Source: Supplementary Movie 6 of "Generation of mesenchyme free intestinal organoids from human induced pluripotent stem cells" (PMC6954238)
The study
The authors differentiate human induced pluripotent stem cells into intestinal organoids (HIOs) without mesenchyme, and test whether they can be used to measure the function of CFTR, the channel mutated in cystic fibrosis.

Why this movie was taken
It belongs to the forskolin swelling assay, in which organoid size is followed with forskolin (raises cAMP, activates CFTR) or with DMSO. This is a DMSO (no forskolin) movie. The HIOs, about day 30 of differentiation, are in 3D Matrigel; their medium already contains cAMP. The genotype is uncertain: the supplement lists Movie 6 as RC204-corr (ΔF508 corrected), but the label in the frames reads "RC-204 DMSO", the name used for the uncorrected ΔF508 line (listed as Movie 4). Single panel, greyscale, apparently transmitted light with no fluorescent marker; the dark round objects are organoids. Keyence microscope. Printed clock (h:min:s) from 0:00:00 to 18:35:00, which works out at about 5 min per frame (the methods state imaging every 2.5 min). Scale bar 250 µm.

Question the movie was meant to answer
Does the size or appearance of the organoids change over about 19 h in DMSO, and if so how and when?

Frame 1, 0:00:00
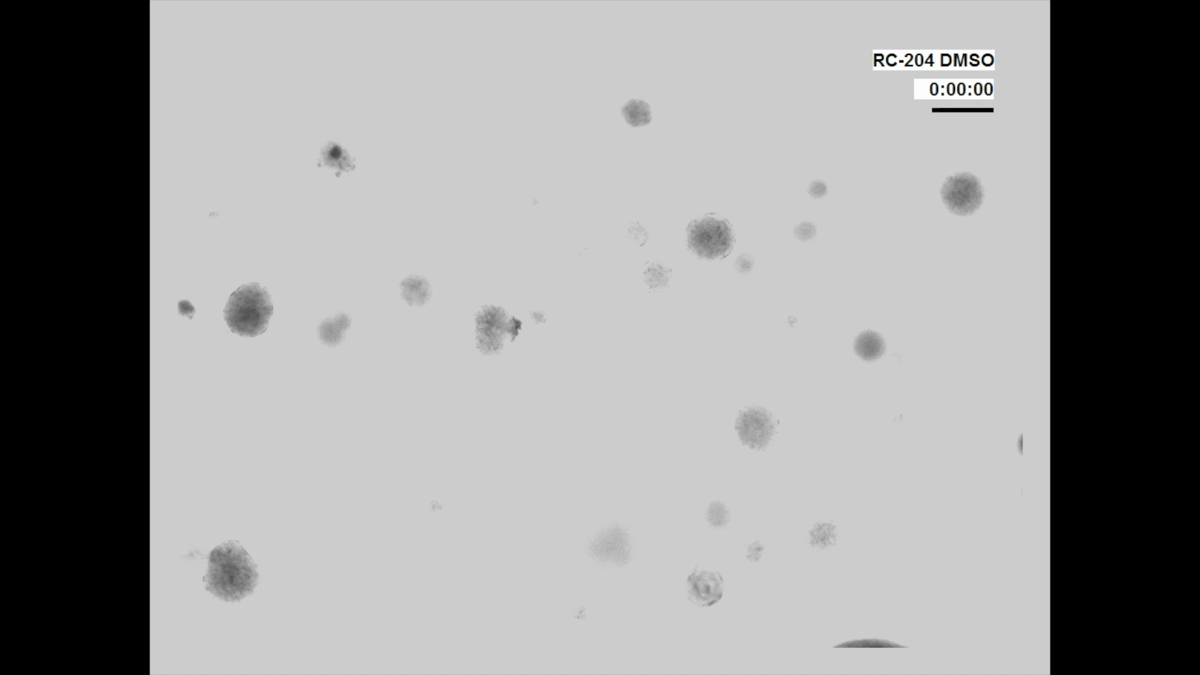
Each organoid is a ball of human intestinal epithelium grown from iPSCs and held in Matrigel without mesenchyme. In such organoids the apical membranes generally face an enclosed lumen. When cAMP rises, protein kinase A opens apical CFTR, chloride leaves the cells into the lumen, sodium and water follow, and the trapped fluid stretches the wall. Forskolin swelling therefore reads out CFTR function. This DMSO movie asks what the epithelium does without that push, although cAMP already in the medium may sustain some secretion. Genotype matters: uncorrected ΔF508 CFTR is mostly misfolded and degraded before reaching the membrane, so little CFTR-driven swelling would be expected, whereas corrected cells could secrete. The label and the supplement disagree, but the same swap runs through all four RC204 movies, and the forskolin movie labelled corrected is the one with large, swelling cysts. The printed label is therefore probably right, and these cells are probably uncorrected ΔF508.

At the start, the organoids look compact rather than fluid-filled. The largest are about 200 µm across, and their thick cell mass blocks light almost to the edge, with no large clear lumen, though a small or collapsed one could be hidden. One smaller organoid has a paler interior inside a darker rim, possibly a lumen. Others are irregular, with a dense clump attached or contained, probably dead or shed cells. Fainter, blurred ones probably lie out of focus, so their outlines are less reliable for sizing.

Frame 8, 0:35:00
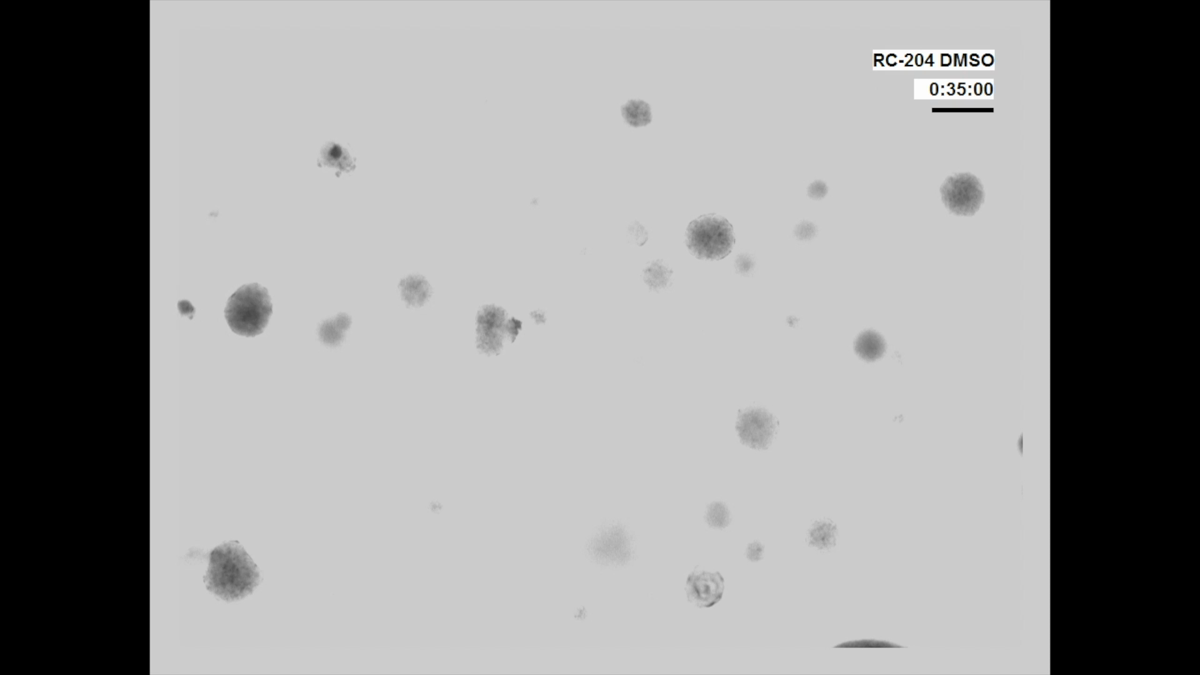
The epithelium holds its volume over the first 35 minutes. The large compact organoids keep the same diameter and stay dense to the edge, and the smaller one with the paler interior neither widens nor thins its rim, so no lumen is visibly filling or emptying. The slight sharpening or softening of some outlines fits focus drift better than cell movement.

In CFTR-competent intestinal organoids studied elsewhere, forskolin often causes measurable swelling within about this time, so these organoids show no comparable fast response. That is expected in DMSO, and it also suggests that the vehicle causes no quick osmotic swelling or collapse. Probably any secretion sustained by cAMP in the medium is small, or balanced by absorption and leak between cells. The stillness cannot settle the genotype, since corrected cells without an added stimulus could look the same, and a little fluid in a small hidden lumen would barely change the outline.

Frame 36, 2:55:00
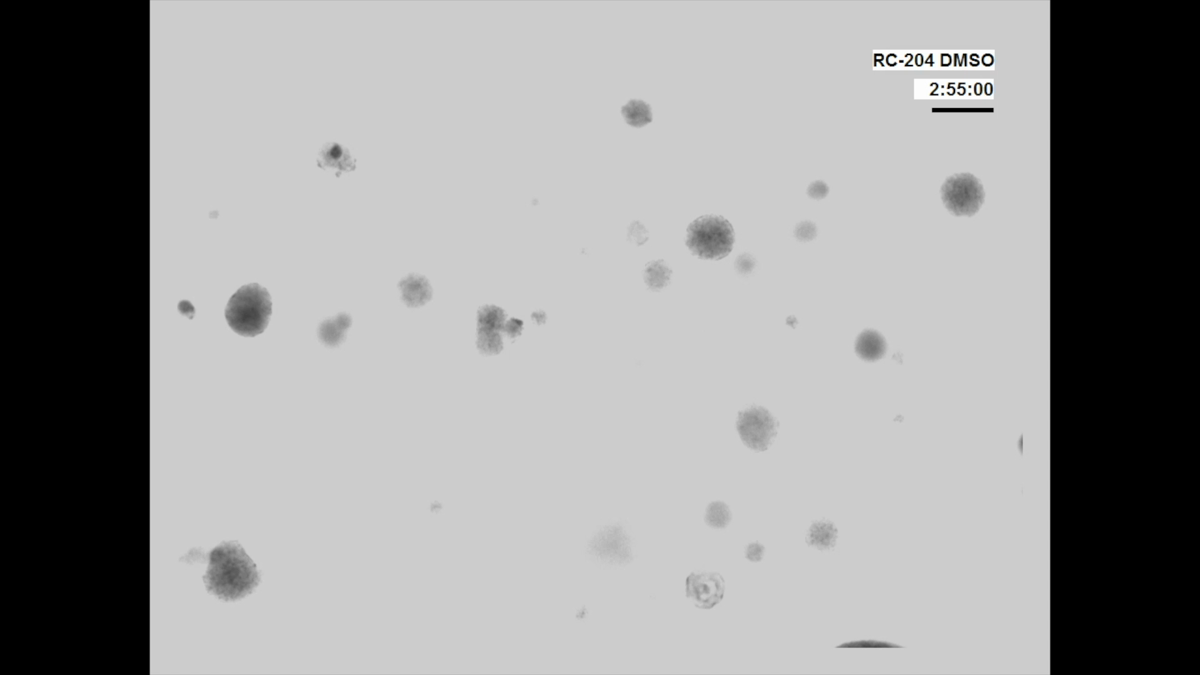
The epithelium still holds its volume at nearly three hours: the large compact organoids keep their diameter to within what I can judge by eye, and none opens a clear lumen. The organoid with the paler interior keeps its width too, although its internal rings look somewhat different, so there is no sign of net fluid gain or loss there. Its altered texture, like the crisper edges of several neighbours, may be partly a focus effect.

The one modest change is in the irregular organoid with the attached clump. Its body gradually resolves into two lobes with a shallow waist, and the clump looks rounder. Its cells may be tightening their contacts and rounding up into separate balls, which would be reshaping rather than secretion, but focus drift could also have revealed lobes already present.

The steady size now argues against a slow secretory swelling over this period, as well as a fast one. Any basal secretion is therefore probably small or offset by absorption and leak, whichever genotype this is.

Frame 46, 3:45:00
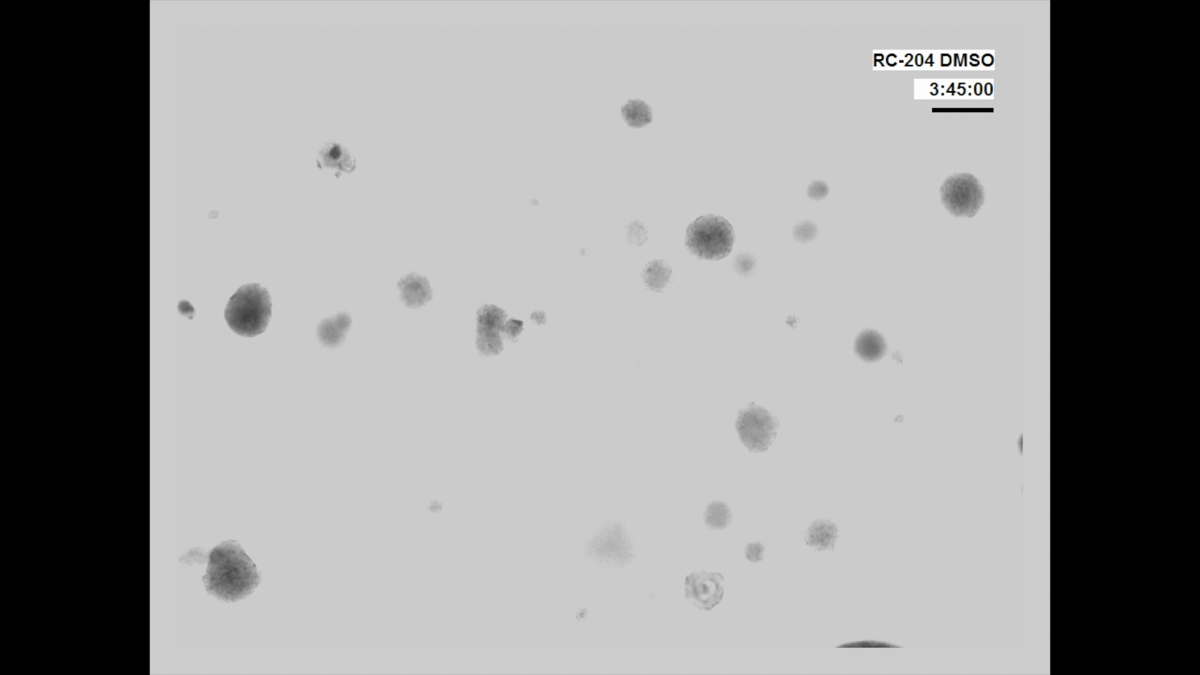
The epithelium stays at steady volume through these 50 minutes. The large organoids keep their diameters and remain dense to the edge, and the one with the paler interior keeps its width and internal rings, so no lumen is visibly gaining or losing fluid. The slight differences in a few outlines are too small to separate from focus drift. By-eye sizing does have a limit: a 3% change in diameter, easily missed, would be roughly 9% in volume, so very slow secretion or growth remains possible.

The two-lobed organoid does not separate further, and its attached clump still has a dark, angular corner. This weakens my earlier suggestion that its cells were rounding up into separate balls; the cells probably still adhere as one body. No organoid visibly breaks up either, so the flat size is unlikely to be swelling masked by large-scale cell loss.

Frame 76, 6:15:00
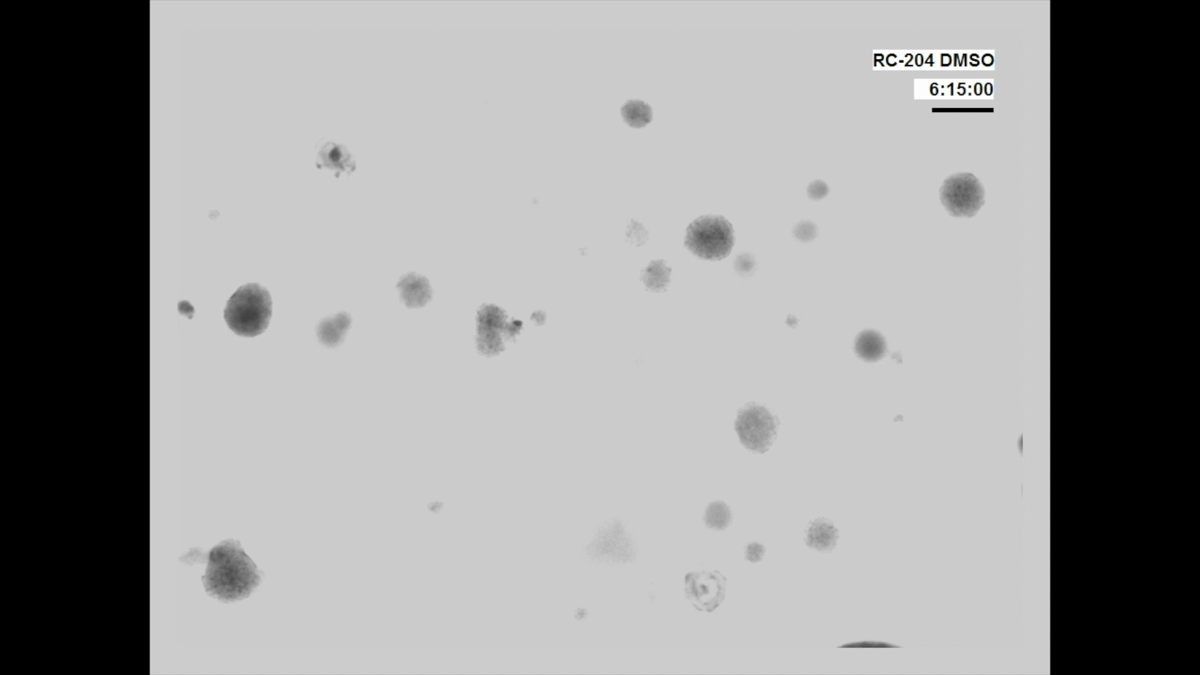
The organoid with the paler interior begins to open its lumen during these two and a half hours. Its clear space roughly doubles in area around a small central body, the wall resolves into a separate rim, and the whole organoid widens by about 5%, from roughly 168 to 177 µm, after almost four hours without change. Fluid collecting inside and pressing the wall outward would fit this. Cells loosening or dying inside could clear the interior too, but would not by themselves push the wall out. Without a CFTR inhibitor or tracer, the movie cannot say whether CFTR, another transporter or cell rearrangement is responsible.

The compact organoids stay dense to the edge and open no lumen, but they widen by about 1–3% over the interval. That is close to the edge uncertainty for any one of them, yet all go the same way, so slow growth or a little hidden fluid is possible; no strong secretory response appears.

The clump attached to the two-lobed organoid also changes. Its dark part condenses from an angular wedge into a compact rounded spot, and the paler part beneath shrinks, while the body keeps its size. Dying cells condensing, or loosely held cells rearranging, would fit, but without a death marker neither is established.

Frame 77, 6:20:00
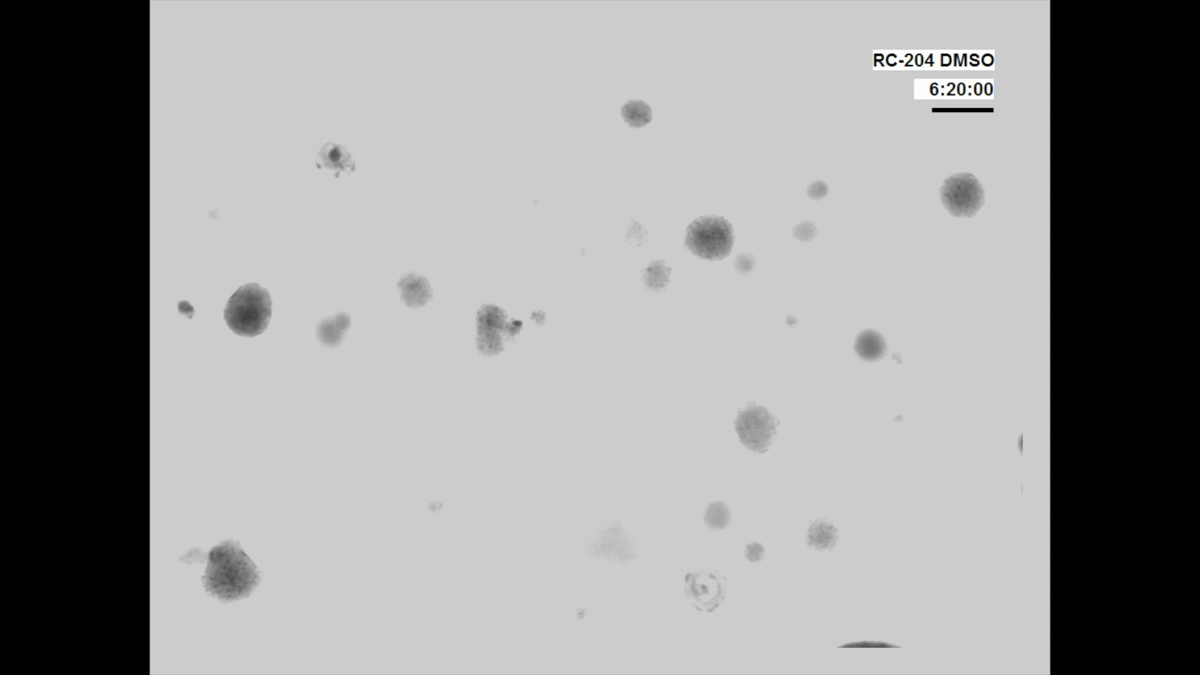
The epithelium does not visibly change in these five minutes. The compact organoids keep their diameters and stay dense to the edge, so they show no net fluid gain or loss.

The states reached at 6:15 persist: the small dense spot still sits beside the two-lobed body, and the organoid with the paler interior keeps its open inner ring, uneven rim and width. The opened interior was therefore not single-frame flicker, and the process that opened it is too slow to see at this interval. The persistence does not tell us whether that process is fluid entry or cell rearrangement.

Several fainter organoids, and the blurred triangular mass, look slightly paler or differently edged, all without changing size. So small a shift across separate organoids fits focus or illumination better than a shared cellular response, and it cautions against reading the rim's texture from single frames.

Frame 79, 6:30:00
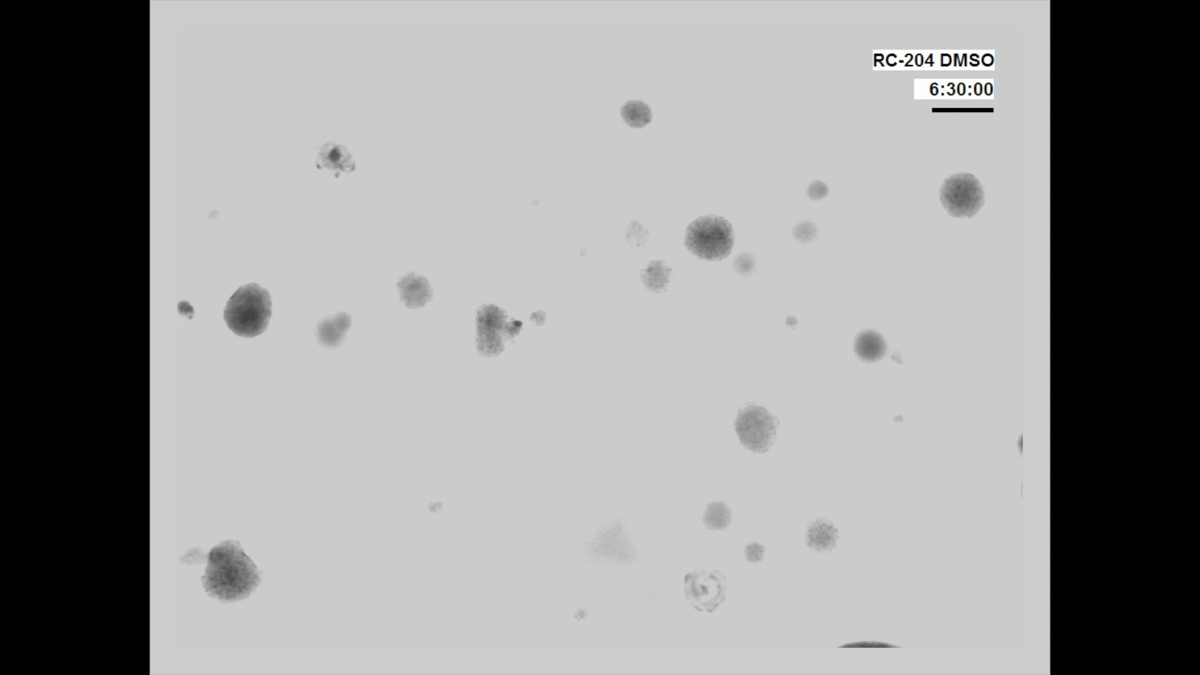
The epithelium keeps its volume over these ten minutes. The compact organoids hold their diameters and stay dense to the edge, and the two-lobed body and its small dense spot keep their arrangement, so there is no visible net secretion, absorption or cell shedding.

The organoid with the paler interior also keeps its width, though its rim now looks slightly more continuous than at 6:20. Cells are unlikely to rebuild a wall this quickly, and other organoids regain contrast at the same moment, so a small imaging shift is the simpler reading. The rim is therefore probably intact, with some stretches too faint to show in every frame. Ten minutes is too short to test whether the interior is still filling: at the pace of the previous hours the organoid would widen by less than 1 µm.

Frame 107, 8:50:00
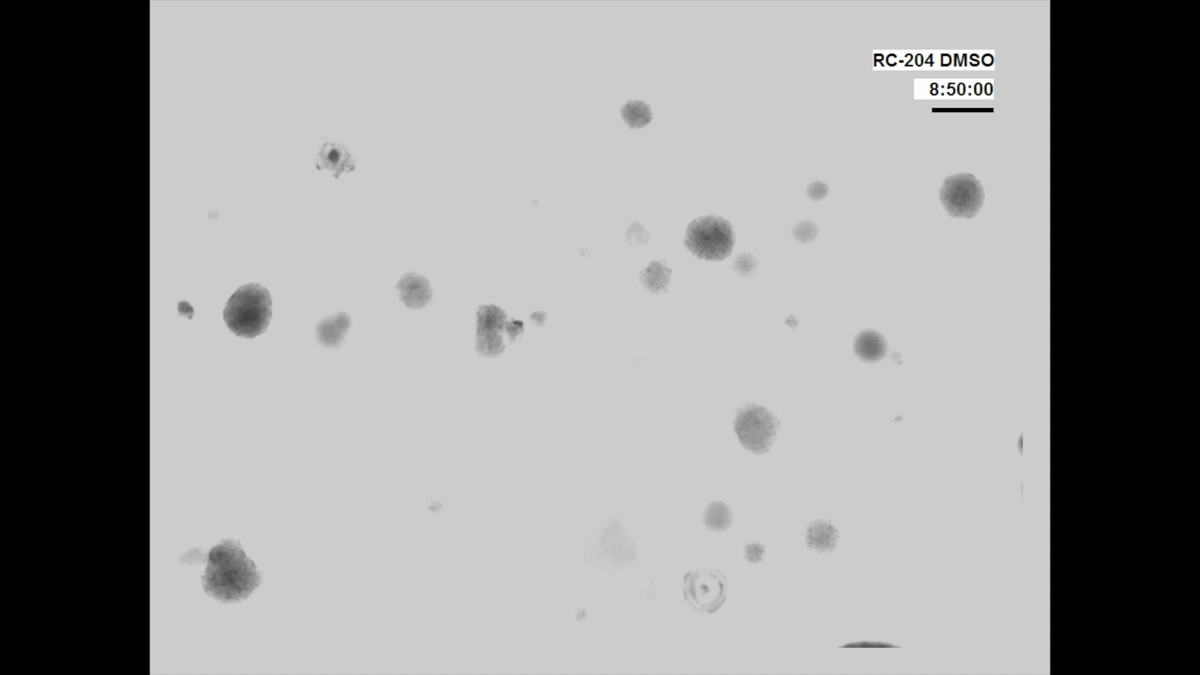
The organoid with the paler interior keeps opening its lumen. It widens by about 7% in a little over two hours, from roughly 177 to 190 µm, and its clear space grows by about a third around the small central body, so that a smooth, nearly continuous rim now encloses it. A closed rim that moves outward as the interior clears fits slow fluid accumulation around shed cells, perhaps sustained by cAMP in the medium, better than cell loss. Growth of the wall itself could contribute. The dense-core organoid changes in the same direction: its halo smooths and spreads by 2–3%.

The compact organoids stay dense to the edge and open no lumen. They widen by 1–2% here, and are 4–6% wider than at 0:35. That is slow enough for growth or a trickle of hidden fluid, and far from a strong CFTR-driven response.

The blurred triangular mass loses contrast while most other faint organoids hold or gain it, so a focus change across the whole field does not explain it; what it is remains unclear. The dark spot beside the two-lobed body becomes angular again with a wispy edge below, and stays attached with no visible shedding.

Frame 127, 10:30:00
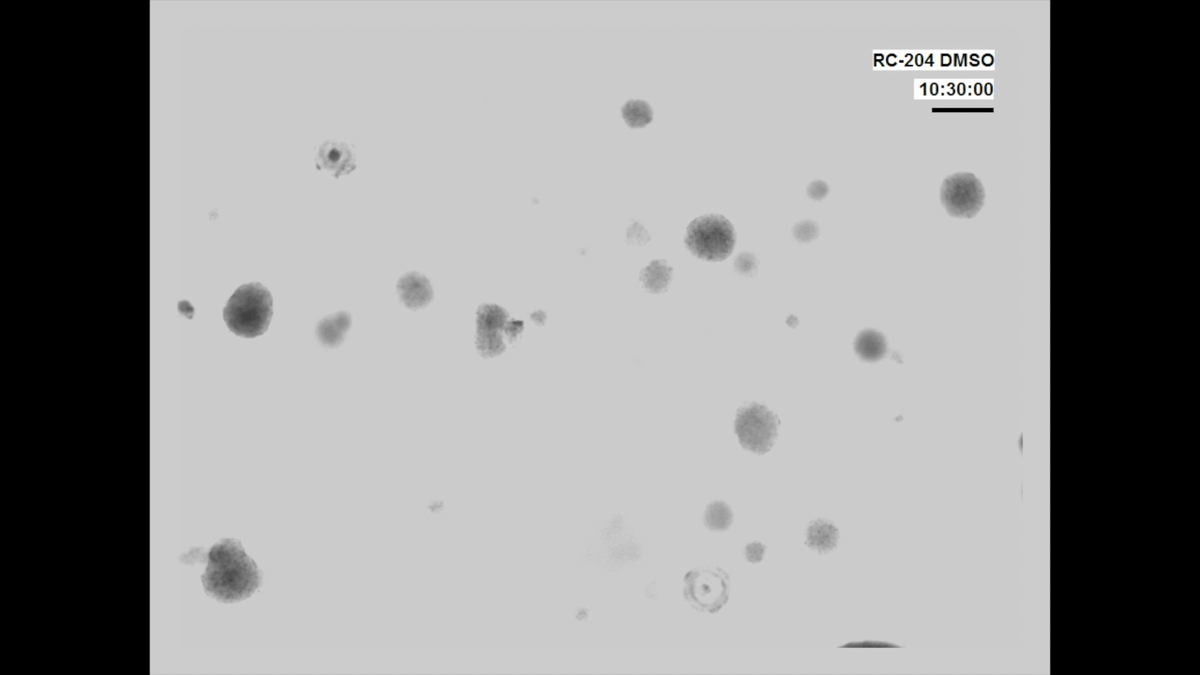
The organoid with the paler interior continues to enlarge: it gains another 4–5% in diameter, to about 198 µm, with a rounder outline and a larger clear space around its small central body. Since it has widened step by step since about four hours, fluid slowly collecting inside the wall is now a serious explanation, perhaps sustained by cAMP in the medium. Growth or relaxation of the wall could also contribute. One organoid cannot reveal the CFTR genotype, and secretion need not pass through CFTR.

The halo of the dense-core organoid spreads by about 4%, a second case of a pale zone widening around a dense body. The compact organoids stay dense to the edge and open no visible lumen, but are now 5–8% wider than at 0:35, so they enlarge too, far more slowly.

The clump beside the two-lobed body is still being reshaped: its dark part flattens into a bar that reaches toward the body, while the body itself widens only slightly. The triangular mass separates into two faint patches with a gap between them, which looks more like a mass thinning or coming apart than a change of focus, though it is too blurred to tell.

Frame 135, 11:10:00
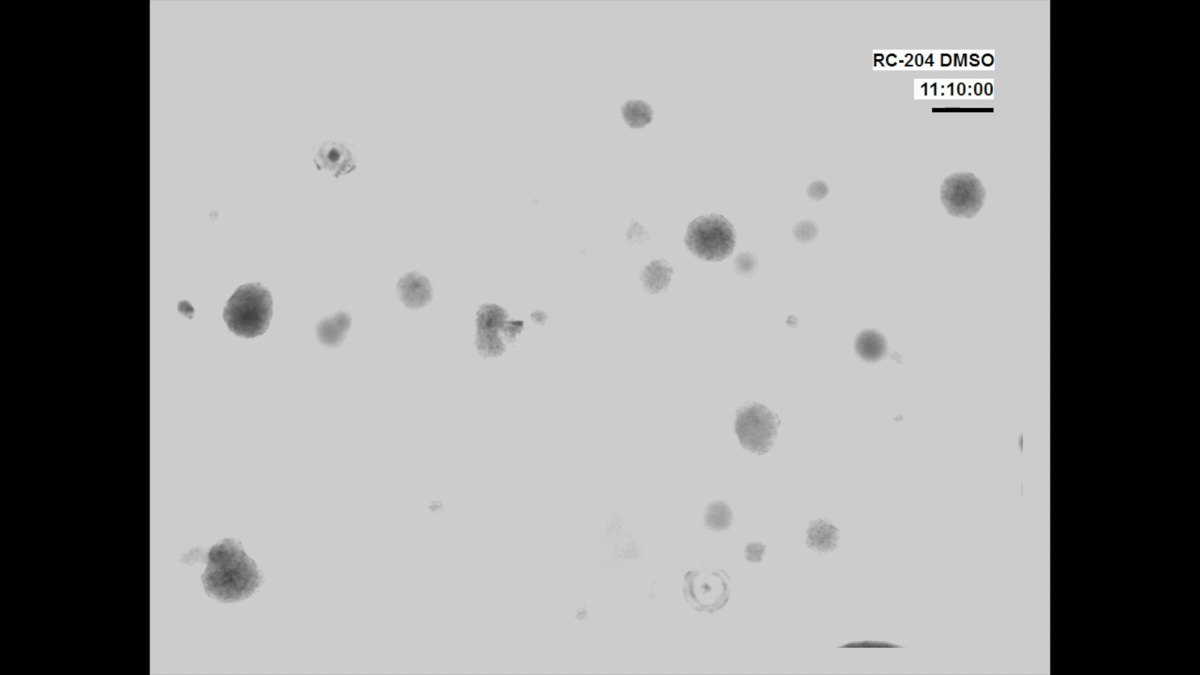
The compact organoids keep a steady volume over these 40 minutes: their diameters hold and they stay dense to the edge, so any growth or net secretion is too slow to see at this interval. The two-lobed body also keeps its size, while the dark bar of its clump extends slightly further toward it.

The organoid with the paler interior does not measurably widen, but at the pace of the preceding hours it would gain only about 3 µm, so this pause neither supports nor weakens slow filling. Its rim now looks open on one side, while its width and small central body stay the same. If fluid under pressure had escaped through a real breach, the wall should have sagged inward, and it does not. The gap is therefore more likely a thin stretch of wall losing contrast, since other organoids pale slightly at the same time. A breach in a wall that was never under pressure remains possible.

